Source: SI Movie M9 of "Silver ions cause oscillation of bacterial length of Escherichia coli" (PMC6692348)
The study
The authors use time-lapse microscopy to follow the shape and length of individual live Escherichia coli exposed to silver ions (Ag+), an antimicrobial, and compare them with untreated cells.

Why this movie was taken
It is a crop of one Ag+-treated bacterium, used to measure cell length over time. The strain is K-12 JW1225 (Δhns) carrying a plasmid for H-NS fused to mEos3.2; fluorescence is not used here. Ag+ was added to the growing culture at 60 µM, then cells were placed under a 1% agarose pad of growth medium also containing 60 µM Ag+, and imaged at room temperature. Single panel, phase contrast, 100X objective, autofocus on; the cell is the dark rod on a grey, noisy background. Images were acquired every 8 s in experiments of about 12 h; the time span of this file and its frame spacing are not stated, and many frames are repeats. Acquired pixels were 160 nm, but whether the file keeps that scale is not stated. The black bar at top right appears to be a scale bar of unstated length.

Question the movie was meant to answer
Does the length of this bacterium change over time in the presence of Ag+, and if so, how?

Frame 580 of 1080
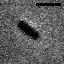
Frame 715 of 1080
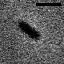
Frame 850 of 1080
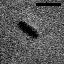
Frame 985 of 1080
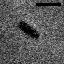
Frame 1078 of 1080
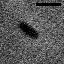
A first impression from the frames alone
The Ag+-treated bacterium shortens by about 15% and never regrows. Seen in frames: the phase-dark rod holds its length within about 3% until about frame 480. It is visibly shorter by frames 580-647 and shorter still by frames 985-1078. On the plateau it exceeds the scale bar, and at the end it is clearly shorter than it. The loss accumulates and does not reverse, unlike the flicker in single frames. No septum forms, so division does not explain it. Established: wall growth can only lengthen a rod, so a lasting loss needs wall recoil, cytoplasmic retraction or loss of contents. Antibiotics that stop growth usually leave length constant or produce filaments or bulges, so net shortening of an intact rod is unusual. Inference: Ag+ causes it, probably through loss of turgor; this one cell has no control.

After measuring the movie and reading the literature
Silver-treated bacterium shrinks, as its authors already plotted
After about five and a half hours in silver ions, this E. coli cell shortens by about one sixth and does not regrow within the 12 h filmed; the shortening is real, but the paper already plots this same cell as its example of a shrinking bacterium.

The bacterium does shorten, and its authors already say so. Its cause cannot be tested here: there is no membrane dye, no viability test, no drug-arrested or fixed cell, and no untreated cell followed for 12 hours.

Fitting a soft-edged rod to averaged frames gives a plateau of 4.52 um, a decline that starts near frame 480-520, and an end length of 3.81 um: a loss of 16% with no regrowth while filmed. Both poles move in and no septum appears. The first reader's size and timing are right.

Display and contrast do not explain it. The movie dims and the cell core is clipped to black, but synthetic rods of fixed size show that such bias alters length and width by similar pixel amounts, whereas the real cell loses about 4.5 pixels of length and 0.5 of width. The full-field movie M2 gives the same curve for this cell (r = 0.996). One point counts against a simple reading: one pole's edge softens from 2.8 to 4.6 pixels, so some tilt or pole thinning in this cell is possible. The M8 cell shortens by 21% without such softening.

Across eight distinct non-dividing silver-treated cells measured, three shorten lastingly and five do not. In M2, a second isolated cell loses 18%, four end within about 3% of their start, and others grow. Untreated M14 grows 28% in 112 minutes.

I infer, at about 60%, damage followed by loss of turgor and contents, with wall recoil or retraction of the cytoplasm. E. coli shrinking as LL-37 permeabilises its membranes is a precedent, so net shortening of an intact rod is not unusual. The pixels do not add independent support: the halo weakens with length in all three shrinkers, but halo change relative to volume change overlaps between shrinkers and other cells, and edge softening is not specific. A starvation or general dying response remains open.

The paper plots this very cell in Fig. 2B, captions the movie as a shrinking cell, reports about 31% of treated cells shrinking, and cites earlier shrinkage under silver. Its Figs 4 and 5 model shrinkage abstractly. The one unplotted detail, a 3-7.5% apparent widening, occurs in eight of eight non-dividing silver-treated cells, so it does not mark the shrinkers and may be partly optical. Interest is low.

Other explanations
1. Starvation, sealed-chamber or general dying response not specific to silver, about 20%. For: 12 h in a sealed pad and no long untreated control. Against: neighbours in the same field start growing late. Not excluded.
2. Partial tilt or local focus change in M9, about 8% as the main cause. For: blur +21%, one pole edge softens 2.8 -> 4.6 px. Against: 16% shortening needs about a 33 degree tilt (geometry, assumed thin rod); neighbours' blur stays within about 6%; M8 shrinks more with no pole softening.
3. Outline bias from dimming, about 3%. Synthetic rods do not reproduce the axial loss.
4. Pad drying as sole cause, about 4%. Four of six isolated M2 non-dividing cells do not end shorter by more than 3%, and others divide.
5. Division: rejected; no septum or daughter.
The remainder is unassigned.

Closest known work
PMC6692348 (opened; the source): same cell, same curve. What is left as new is only the width, halo and blur measurements, none of which is specific enough to count as a finding.
PMC5509375 (opened; LL-37 on E. coli): single-cell length shrinks when the outer and then the cytoplasmic membrane is permeabilised; same kind of event, different agent, minutes not hours, with dyes.
PMC8281304 (opened; SEM of Ag+-treated E. coli): mean length 2.10 -> 1.64 um; same direction, but dried end-point populations.
PMC3869158 (opened): leaking cells can stay phase dark; different trigger. PMC2292600 could not be opened. PMC11633386 was seen in search only.

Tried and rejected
Widening as a warning sign specific to shrinking cells: rejected, it occurs in 8 of 8 non-dividing Ag+ cells. Halo loss as proof of dry-mass loss: rejected, the halo-to-volume ratios overlap. Edge softening as a mark of shrinkers: rejected, 9% in one shrinker against 11% in M4. Fading and blurring as the cause of shortening: not reproduced in synthetic rods. Field-wide cause: against, from M2 neighbours. Core darkness: clipped, unusable. Positive control: the fit follows growth in M14 (+28%). It fails after division in the M2 growing cell, and those values were discarded.

